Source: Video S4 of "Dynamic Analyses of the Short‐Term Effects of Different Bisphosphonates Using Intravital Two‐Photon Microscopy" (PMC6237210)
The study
The authors use intravital two-photon microscopy in the skull bone of living, anaesthetised mice to examine how three nitrogen-containing bisphosphonates (risedronate, alendronate, minodronate), drugs used for bone-resorptive disease, act on mature osteoclasts in the first day after one injection.

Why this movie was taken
It is the alendronate movie in a set that also has an untreated control and the two other drugs. Female a3-GFP mice were given daily RANKL injections, beginning 2 days before imaging, to produce osteoporotic conditions. Imaging was 12 h after a single intravenous dose of alendronate (100 µg/kg). Green is GFP fused to the a3 subunit of the V-type proton pump, abundant in mature osteoclasts; it shows both the cells' shapes and where the pumps are inside them. Single panel; bone is not shown in a separate colour. The printed clock (h:mm:ss) runs from 0:00:00 to 0:20:00; playback is 300×. Scale bar 50 µm.

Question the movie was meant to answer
How do the shape and movement of mature osteoclasts, and the distribution of their proton pumps, behave over time 12 h after alendronate?

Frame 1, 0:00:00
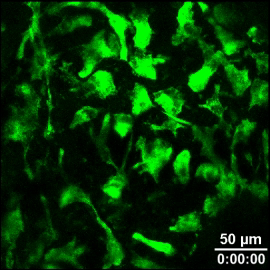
Mature osteoclasts, the multinucleated cells that dissolve bone, crowd the marrow-facing surface of this living skull, as expected after RANKL injections. A resorbing osteoclast seals itself to bone with an actin ring and sends a3-containing V-type pumps, largely from lysosomes, to its ruffled border, where they acidify the space beneath. In other work, such cells alternate between flat, fairly static resorbing states and more mobile states with changing processes. Alendronate binds mineral, enters osteoclasts as they take up bone-bound drug, and blocks farnesyl pyrophosphate synthase. The Rho, Rac and Rab GTPases then lose the lipid anchors they need to organise actin and move vesicles. The movie asks whether 12 h of exposure has altered shape change and pump traffic.

The osteoclasts still hold varied shapes: compact bodies some 20–30 µm across, spiky-edged cells, and cells drawn into processes tens of micrometres long. Abundant a3-GFP is unevenly spread, concentrated in one part of several cells and thin and speckled in their margins; small dark spots are probably nuclei or vacuoles. Cell thickness and depth also affect brightness, so bright regions need not be ruffled borders. The cells look intact, but one frame cannot reveal motility or resorption.

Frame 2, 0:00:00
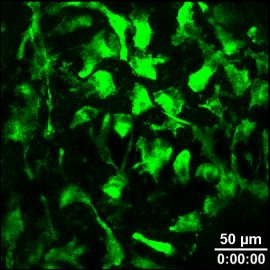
The osteoclasts show no change, and none could be expected, because the clock still reads 0:00:00 and this is effectively the same moment. The match says nothing yet about whether alendronate has slowed them.

It does give a baseline for pump distribution. One osteoclast near the centre holds dense a3-GFP in an elongated part of its body, while its thin, spread margin carries only a fine speckle. A smaller star-shaped neighbour has a grainy a3 signal through its body and short pointed processes. Such grain would fit pumps on lysosome-related vesicles, though noise contributes and single vesicles cannot be resolved with confidence here. If actin remodelling and vesicle transport persist, these margins and processes should be among the first places to shift over the coming minutes; if the cells are static, they should hold their outlines.

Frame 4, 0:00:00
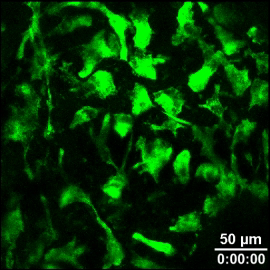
The osteoclasts have had no time to act: the clock still reads 0:00:00, and every cell keeps the same outline and the same a3-GFP pattern. This stillness is not evidence that alendronate has immobilised them.

The repeat does add to the baseline for pump distribution. One oval osteoclast, beside the large spiky-edged cell, carries dense a3 through one end and much less around a dark spot, possibly a nucleus or vacuole, toward the other. That lopsidedness could mean that pump-bearing vesicles are gathered on one side of the cell, or simply that the cell is thicker there. A nearby group of dimmer osteoclasts lies so close together that their borders blur, and a single plane cannot tell contact from overlap. If pump traffic continues, the dense end of the oval cell should shift or reshape over minutes, even where its outline holds.

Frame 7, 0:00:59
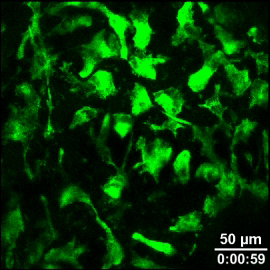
Most osteoclasts hold their shapes through this first real minute: the compact bodies, the long processes and the points of the star-shaped cell stay within about a micrometre of where they were. One does not. The thick, a3-rich process ending just above the central group has already drawn back its tip by 1–2 µm while its own cell body and its neighbours stay put, so drift of the tissue cannot explain it. Local detachment, contraction or actin disassembly is probably under way there. The still majority fit flat, settled cells, and would also fit cells whose Rho and Rac signalling alendronate has impaired; one minute cannot separate these, since even a mobile osteoclast may move little in that time.

The a3 pumps keep their overall distribution. The oval cell stays dense at the same end, and the central cell keeps its dense body and thin margin. A dark spot in the triangular cell beside it persists, so it is probably a real nucleus or vacuole rather than noise. Fine speckle differs slightly, but no more than noise could explain, so vesicle traffic may continue unseen.

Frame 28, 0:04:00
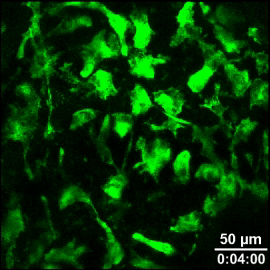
Several osteoclasts are now remodelling their edges while their bodies stay put, so actin turnover probably continues at 12 h after alendronate and these cells are not frozen. The thick process just above the central group, already withdrawing, has drawn back a further 3.5 µm or so and its tip has become blunter. Another cell is doing the opposite, pushing an oblique process out by about 2 µm. The triangular cell's rounder neighbour has begun to push out a lower corner, and a leaf-shaped cell nearby has taken on a smoother, arched margin with a3 outlining it more clearly. Withdrawal and protrusion thus run side by side in different cells, each at roughly 1 µm per minute, which suits local control of actin rather than one contraction of the whole sheet. Small focus shifts could contribute to the subtler changes.

The a3 pumps keep their coarse pattern: the oval cell remains dense at the same end, and the central cell keeps its dense body and thin margin. Cell edges are therefore changing without wholesale pump redistribution. Probably enough Rho-family signalling persists for local protrusion and retraction, but without the untreated movie we cannot say whether this is slower than normal.

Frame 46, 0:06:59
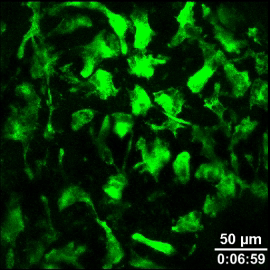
The osteoclasts keep reshaping locally while most cell bodies stay anchored, as expected if actin is being assembled and dismantled at their edges. A small star-shaped osteoclast has shortened one side process by about 3.5 µm. The cell just above the triangular one has drawn in its square lower corner by about 2 µm, leaving a rounded, frayed edge, and the thick process beside it goes on withdrawing, by only 1–2 µm in these three minutes. The leaf-shaped cell has pulled in both ends by 1–1.5 µm and is rounder, with a3-GFP outlining a darker interior. Against this, the oblique process has advanced another 2 µm. Retraction is seen in more cells, but protrusion clearly persists, so alendronate has not left these osteoclasts able only to withdraw.

The a3-rich regions remain in the same parts of the triangular, central and oval cells, so pumps have not visibly dispersed. Stable pools could still exchange vesicles, and this pattern does not measure acid secretion.

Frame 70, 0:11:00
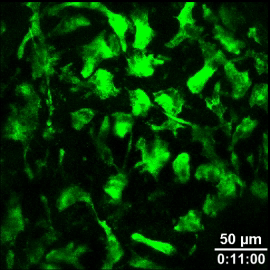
The osteoclasts are now losing contacts as well as reshaping edges. A dim, rounded body had been joined to a bright neighbour by a short a3-positive bridge; the bridge thins and parts at about 8–10 min, while the dim body keeps its brightness, so a focus shift is an unlikely cause. Either two cells have let go of each other or a tether within one cell has broken, which a3 alone cannot tell. The triangular cell has drawn in its top corner by about 4 µm and rounded off. The speckled cell has pulled in its pointed corner by about 2.5 µm while its opposite side edges forward by 1 µm, and the small star-shaped cell has lost another 2 µm of its side point. The oblique process still advances, but by only about 1.5 µm in four minutes. Local actin assembly therefore probably continues alongside retraction.

The a3 pumps are rearranged most visibly in one long, thin process: its swollen, a3-rich end has become a bead that has moved about 5 µm toward the cell body, leaving a dimmer remnant where the end had been. Retraction carrying pump-bearing membrane with it is likeliest, though a small depth shift could look similar. The oval and central cells keep their coarse pump patterns, so these local changes do not amount to pump dispersal across the population.

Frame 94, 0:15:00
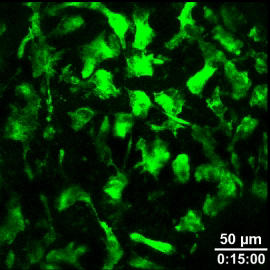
The osteoclasts continue to reshape in both directions without leaving their places, so actin is probably still being built and dismantled about 12 h after alendronate. An elongated cell far from the central group has pulled in its pointed end by about 5 µm and rounded it off. The thick process above the centre, after withdrawing slowly, has lost its last stout, bright 3–4 µm and is now a thin, dim strand, and the star-shaped cell has begun to draw in its upper spike, by about 4 µm. New protrusion appears in the leaf-shaped cell, which grows a sharp side point. This point arises at a fresh site rather than where the cell had earlier withdrawn, so the cell is choosing a new direction, not undoing its retraction. The triangular cell has a more distinct fine point at its upper corner, and the cell above it now has a straighter, squared lower edge.

The bead of a3 in the long, thin process has moved another 3–4 µm toward its cell, leaving a dim gap before the small body below. Retraction, vesicle movement or a depth shift could each explain this. The a3-rich regions of the triangular, central and oval cells persist, so edge remodelling still proceeds without wholesale pump redistribution.

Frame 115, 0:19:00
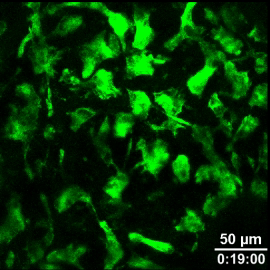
The osteoclasts keep withdrawing and reshaping individual processes, so their actin machinery is probably still working. The beaded process has shortened by about another 5 µm and its terminal bead has merged into a blunter, more continuous a3-rich end. Because the small body it left below stays equally bright, a progressive retraction now looks likelier than a depth shift.

The small star-shaped osteoclast beside the bright peg-shaped cell has withdrawn most of what remained of its upper spike, about 6 µm, and nearly all its side point, becoming kite-shaped. A feathery cell beside the triangular cell's rounder neighbour has also drawn in its upper point and gathered a3 into a compact, clumped body. Protrusion goes on too: the leaf-shaped cell has become angular as the two ends it had earlier pulled in grow out again by 1–2 µm, so in this cell retraction is reversible. Most of these changes were in place by 18 minutes and altered little in the last minute.

The triangular, central and oval cells keep their positions and broad pump patterns. Alendronate has therefore not abolished local motility here, but any slowing, or effect on acid secretion, cannot be judged without the control.

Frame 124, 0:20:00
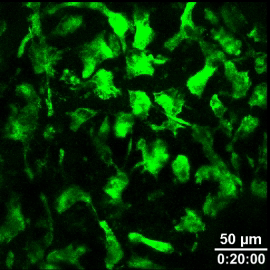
The osteoclasts are still remodelling single edges in this last minute. The small kite-shaped cell beside the bright peg-shaped one pulls in its remaining side point by about 2 µm, becoming narrower and rounder, with a3-GFP tracing its rim around a darker interior. The triangular cell's fine upper corner also blunts slightly, while one point of the leaf-shaped cell may lengthen by 1–2 µm, close to the limit of detection. Local actin disassembly or contraction probably drives the withdrawals. The shortened beaded process has not regrown.

The a3-rich regions of the oval, central and triangular cells persist, so pump pools remain polarised or at least unevenly held. Over 20 minutes, these alendronate-exposed osteoclasts mostly kept their places while reshaping processes in both directions. In these cells, prenylation block at 12 h is probably incomplete, or its effects on actin are partial. Reduced motility or resorption cannot be judged without the control and an acid or bone readout.

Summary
Mature osteoclasts acidify bone through a3-containing V-type pumps, delivered by vesicles and held in place within an actin-dependent attachment. Alendronate blocks the prenylation of the small GTPases that support both actin organisation and vesicle traffic. At 12 h, these osteoclasts mostly held their ground but kept remodelling their edges. One withdrew a thick process by about 12 µm in 14 min: roughly 1.3 µm/min for the first 3 min, 0.6 µm/min until 11 min, then a quick collapse to a thin, dim strand. Another extended an oblique process by about 8 µm, mostly between 2 and 11 min. A star-shaped cell lost its side point between 4 and 10 min and its upper spike between 12 and 18 min. A beaded process withdrew by about 14 µm between 8 and 18 min, and an elongated cell rounded its pointed end between 11 and 15 min. A bridge between a dim body and its bright neighbour parted at 8–10 min. Local actin assembly and contraction probably persist. Most a3-rich regions stayed in the same parts of their cells, with local rearrangement in withdrawing processes.

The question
The movie answers partly. Twelve hours after alendronate, most osteoclast bodies stay in place while processes retract and, less often, advance; compare 0:00:00, 6:59, 15:00 and 20:00. Few changes show in the first minute, but they accumulate over several. The a3 signal remains uneven in the central and triangular cells and does not visibly disperse, though the oval cell shortens by about 5 µm. Its brightest regions are saturated and single vesicles are unresolved, so pump traffic and ruffled-border location remain uncertain. In the study's untreated movie, edges shift by a similar average amount (about 0.9–1.0 µm over 10 min, against 0.8–0.9 µm here), so any slowing is small or hidden by differences between single fields. The study's acid-probe movie, from other animals, differs far more: the probe lights about 13–17% of the osteoclast area in the untreated field but about 1% or less in the alendronate field. With one field each this is suggestive only, but it fits acid secretion falling while shape change continues. In other work, non-resorbing osteoclasts are the loosely attached ones that move along bone (PMC6443987), so motility need not mean resorption.

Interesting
The long, two-bodied osteoclast thins its a3-filled neck, whose dimmest part loses about half its signal between 4 and 9 min, and its lower body acquires a blunt end; a faint strand still joins the halves at 20:00. It may be dividing, as RANKL-stimulated osteoclasts do when forming osteomorphs (PMC7938889), or just retracting or leaving the focal plane. Confidence is moderate for thinning, low for fission. The bridge that parted raises the same question, or may be a lost contact between neighbours. Longer z-stacks with membrane and nuclear labels would tell.

The beaded process withdraws and leaves a small, dim a3-positive body where its swollen end had been. That body could be a shed fragment or a separate cell; confidence is low. Volume imaging with a membrane label, plus photobleaching one part, would test continuity.

The speckled cell draws in one corner while its opposite side advances, shifting about 4 µm over 20 minutes. This resembles slow crawling with front and rear coordinated, so its GTPase signalling may be largely spared. Confidence is moderate. Tracking cells alongside fluorescent bisphosphonate uptake, with untreated controls, would test whether low-dose cells move more.

